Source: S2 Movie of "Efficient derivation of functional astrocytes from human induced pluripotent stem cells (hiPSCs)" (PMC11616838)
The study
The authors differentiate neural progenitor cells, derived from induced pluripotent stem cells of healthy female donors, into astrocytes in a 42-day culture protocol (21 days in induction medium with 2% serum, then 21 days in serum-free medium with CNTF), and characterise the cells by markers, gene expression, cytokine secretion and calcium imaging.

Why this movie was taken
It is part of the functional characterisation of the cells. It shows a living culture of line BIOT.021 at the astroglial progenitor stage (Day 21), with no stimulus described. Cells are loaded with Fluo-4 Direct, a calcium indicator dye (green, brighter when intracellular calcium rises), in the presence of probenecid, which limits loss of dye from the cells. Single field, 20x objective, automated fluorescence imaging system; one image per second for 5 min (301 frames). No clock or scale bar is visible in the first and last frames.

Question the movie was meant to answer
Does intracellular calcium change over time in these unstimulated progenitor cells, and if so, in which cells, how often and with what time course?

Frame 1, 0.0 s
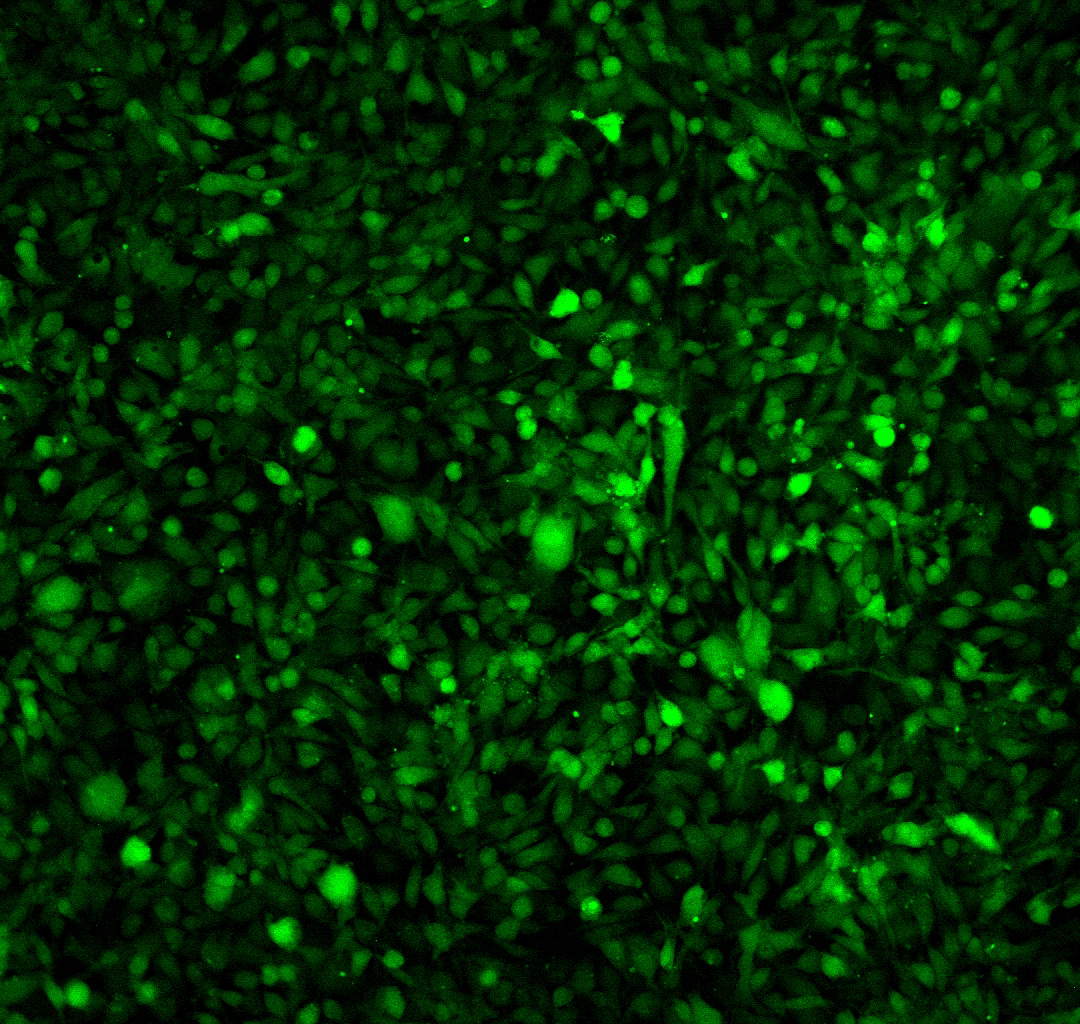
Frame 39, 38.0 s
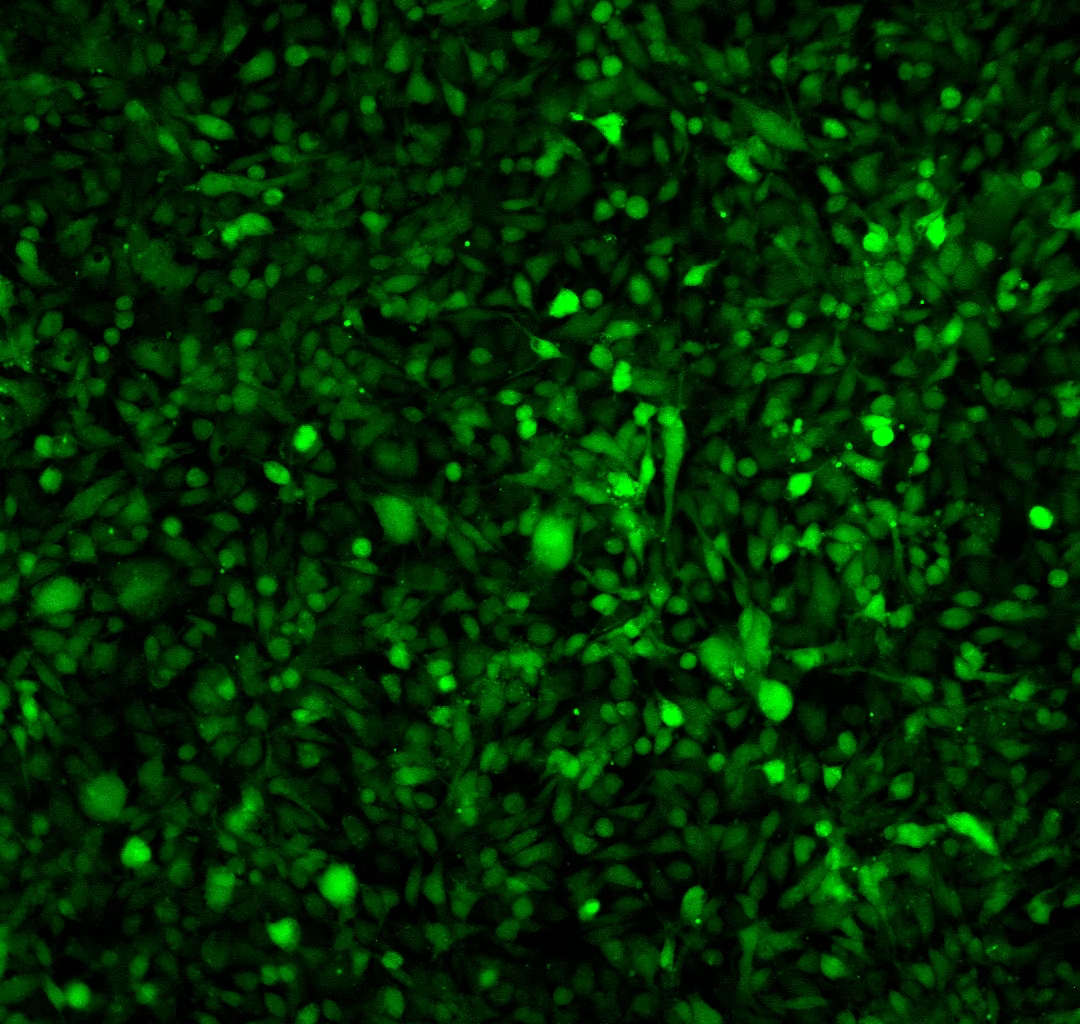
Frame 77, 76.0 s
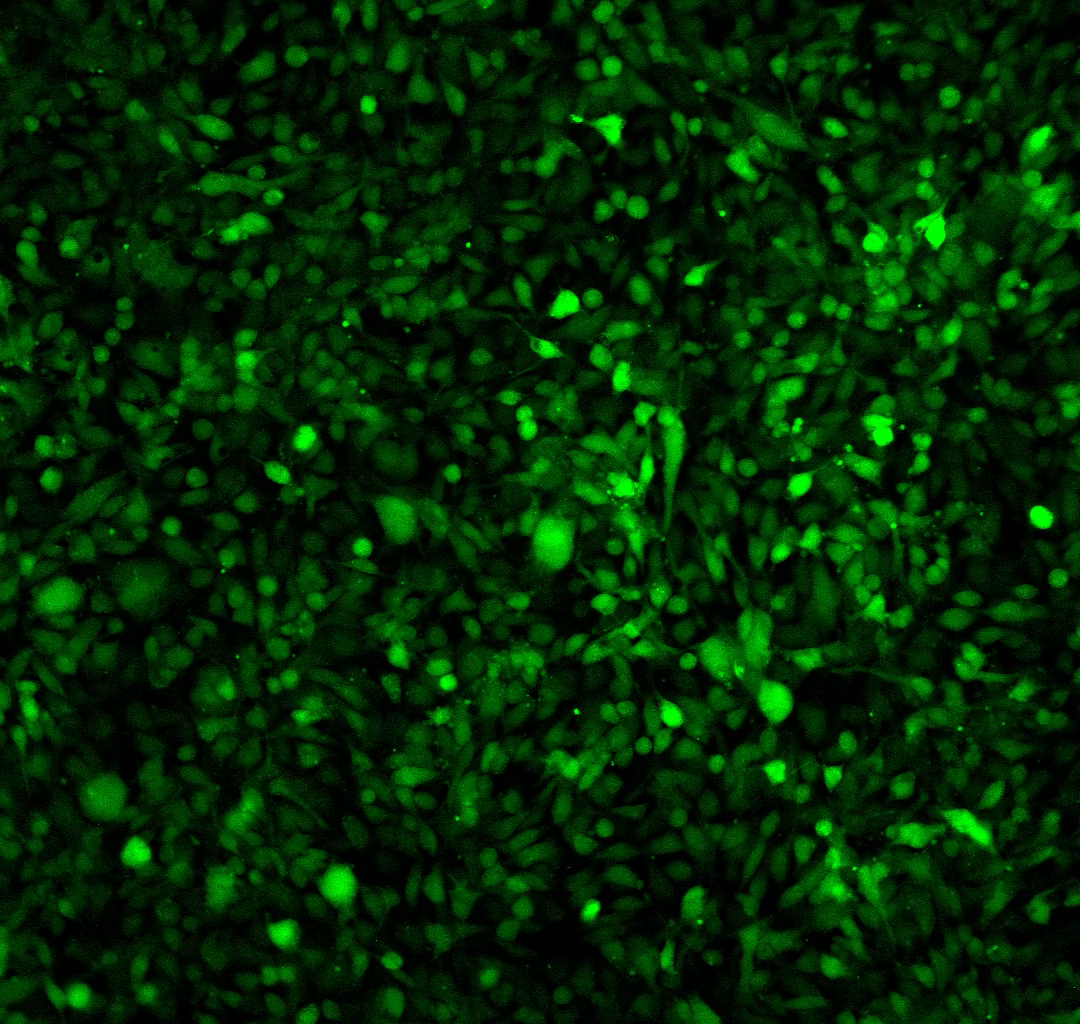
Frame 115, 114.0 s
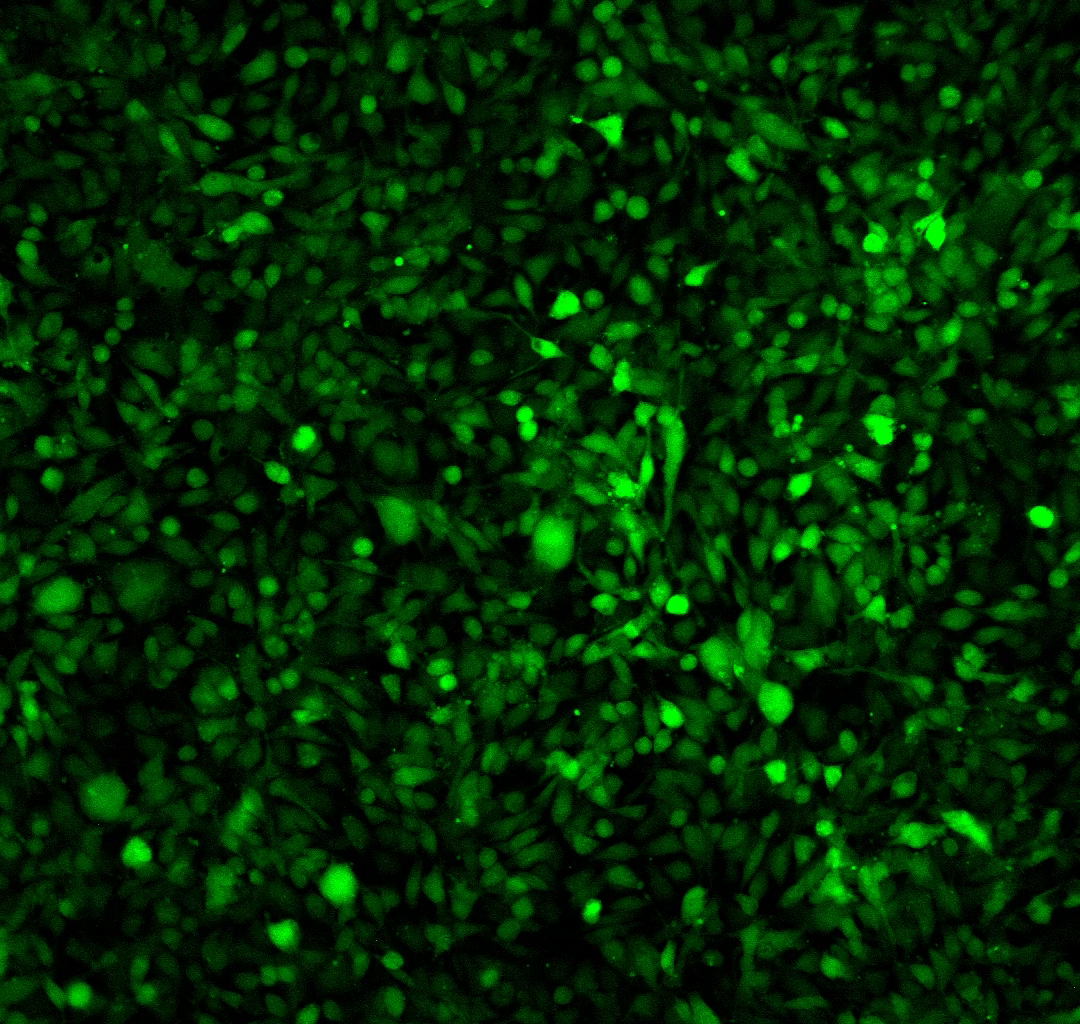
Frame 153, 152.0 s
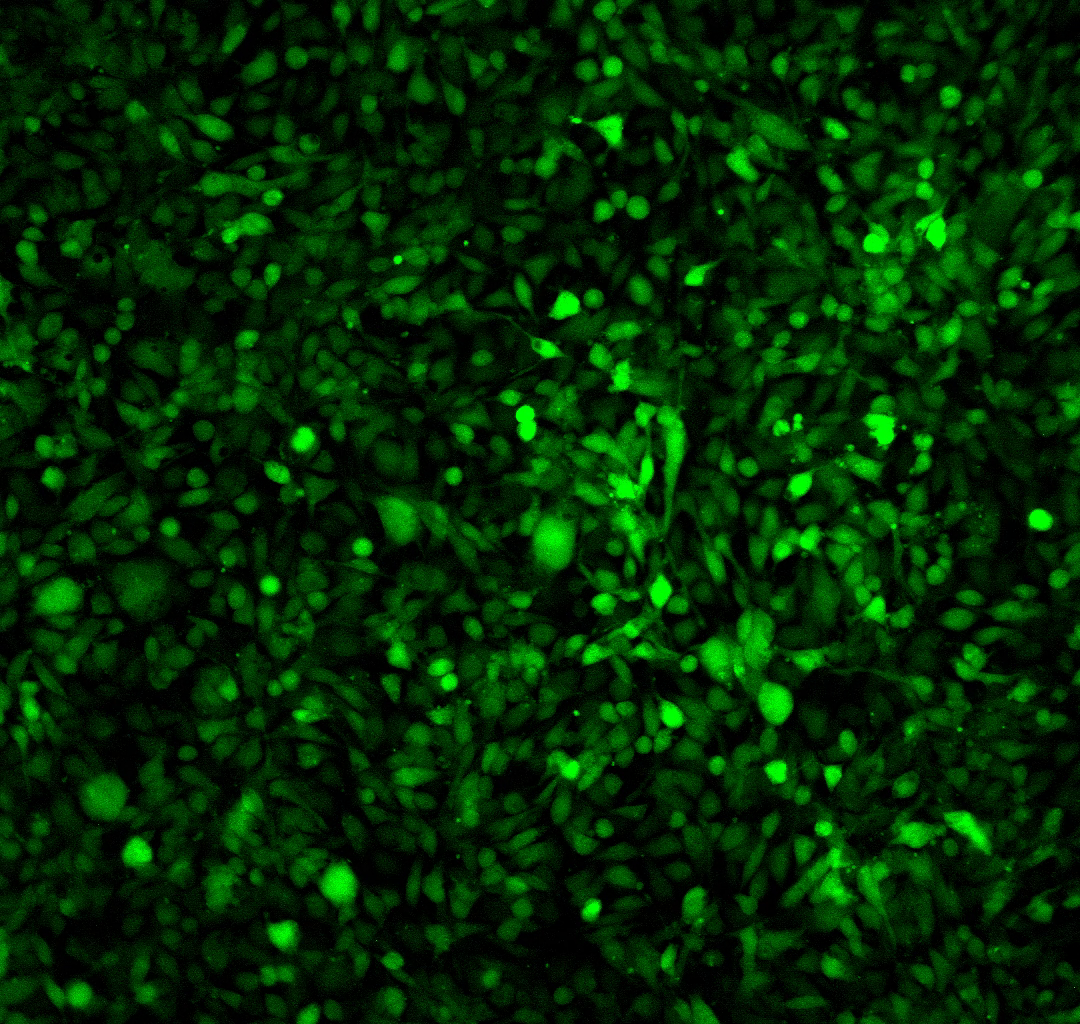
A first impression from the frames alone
Spontaneous firing becomes several times more frequent during the recording while quiet cells also brighten. Measured in the notes: about 2 new transients per 20 s in the first minute rise to over 20 per 20 s at 160-220 s, and even quiet cells gain about 15% Fluo-4 signal from about 100 s to the end. Bleaching or dye loss would lower the signal, so they cannot explain it. An unstimulated culture at steady state should have a constant event rate, so the cells appear to respond to something that starts with imaging or handling. Guesses: light-evoked oxidative or TRP-type calcium entry, warming, slow ATP build-up in the medium, or continuing dye activation. If resting calcium truly rises, calcium-sensitised IP3 receptors would link the two trends. The other line's progenitors show the same trends in the notes, which favours a common cause over a quirk of this well.

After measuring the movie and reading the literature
Resting glial progenitors become more active while filmed
In both five-minute movies of unstimulated human glial progenitor cells, calcium flashes became roughly three times or more as frequent after the first minute or so and most non-flashing cells slowly brightened, so the activity was not steady; whether the imaging light, the handling or something else drives this was not tested.

No movie here varies light, temperature or waiting time, so the cause of this effect is untested. The effect itself is real. In the Day-21 BIOT.021 culture (884 cells), transients of at least 20% of baseline number 24 at 20-80 s, 80 at 160-220 s and 83 at 220-280 s; 59 cells fire more at 160-220 s than at 20-80 s and 6 fire less, and 14 of 16 field tiles go up. Other thresholds, reversed time and injected transients agree. The increase is about three-fold, nearer six-fold for the largest events, not ten-fold.

Most quiet cells brighten too: of 488 below the 12% threshold, 65% end more than 5% brighter than they started and 11% dimmer. The median gain is about 10% from the start, or 15% from a dip near 75 s; under the strictest definition (57 cells) it is 6% and 9%. Distance to firing cells does not matter and the dark floor is flat. A compression-like noise step and a loss of fine contrast after ~36 frames may deepen the early dip, and clipped black makes percentages approximate.

The other Day-21 line repeats both trends (23, 68, 62 events). Day-42 cultures at 20x show only a 1.2-1.5-fold rise in events, and at 40x none; there, large events become fewer. Quiet-cell brightening above the start occurs in five of six movies, not in S3.

I give a response to blue excitation about 40%, and handling or temperature change after 37 C loading about 35%; stage temperature and waiting time are not stated. For light: human Mueller glia given 480 nm pulses once per second showed a slow Fluo-4 rise peaking at 3-4 min, with transients after 2-3 min, and hardly responded to 600 nm. Peak brightening is also larger at 40x within each line. Against: firing does not rise at 40x, brightening in BIOT.021 is not earlier at 40x than at 20x and ends lower, and the published pulses were 100-250 times longer. Continuing dye loading fits poorly with the lag and the fall in S6. Calcium-sensitised release is only hinted at by a slightly larger rise before late firing.

The paper calls the activity spontaneous and shows one trace per condition in Fig 5, with no rate over time. What is new is a likely further case of a known kind: a warning that Day-21 rates in these two movies depend on when they are measured, which bears on the Day-21 versus Day-42 comparison. A dark pause and a light-dose series would decide.

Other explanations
1. Handling, medium disturbance or temperature shift (37 C loading, then stage; stage temperature and wait not stated), ~35%, nearly equal. For: delayed onset, most movies, S6 rises and falls like a decaying disturbance. Against: no direct evidence; time on stage unknown.
2. Continuing dye loading or de-esterification, ~10%, baseline only. For: most cells brighten. Against: dip and lag at Day 21, the fall in S6 after ~144 s, little rise in S3; does not add transients.
3. ATP or other paracrine build-up as first cause, ~10%; may amplify. Against: brightening independent of distance to firing cells, although a well-mixed factor would give the same.
4. Focus, codec or display artefact for the whole result, <5%. For: noise step in all files, early loss of fine contrast. Against: injection, reversal, stable contrast after ~140 s while both trends continue, absence of a matching event rise in files with the same noise step.
5. Chance phasing of slow oscillators, <3%: 14 of 16 and 15 of 16 tiles up, but only two wells.

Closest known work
Nearest, PMC3209432 (opened): human MIO-M1 Mueller glia, Fluo-4, 480 nm once per second; calcium responses in 46 of 47 cells, in most a slow rise to a maximum at 3-4 min, many with transients after 2-3 min; 600 nm gave none in 19 of 21. Same: glia with progenitor traits, dye, pulse rate, both components, time scale. Differs: retinal line, 500 ms pulses, light intended as stimulus, opsins proposed but not proven. What is left as new: an unreported, similar time course in iPSC-derived astroglial progenitors under millisecond pulses, without proof that light causes it.
PMC11567556 (parts opened): phototoxicity in enteroids; cites Knight 2003 (confocal imaging induces calcium transients) and Lavi 2003 (visible light raises ROS and calcium); those two known only from the citation.
PMC2835761 (parts opened): fluo-4 and BAPTA induce calcium spikes in SCN neurons; dye presence, not time in light.
PMC10309582 (parts opened): iPSC-astrocyte calcium pipeline; no such trend in the passages read.
PMC6946540 (not opened, listing): blue-light effects in cultured neurons via medium.

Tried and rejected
A check failed on a transposed array; repaired in a check. Rejected as sole causes: detection bias, sustained defocus, drift, neighbour glare, global gain. Withdrawn after re-checking: that all six movies brighten (S3 quiet cells do not), that 40x brightening is earlier in both lines (not in BIOT.021), and independence-based p values as the main statistic (replaced by tile resampling). The neighbour-merging step changed nothing in S2. Searches on cold-evoked glial calcium and two-photon light effects gave nothing closer.

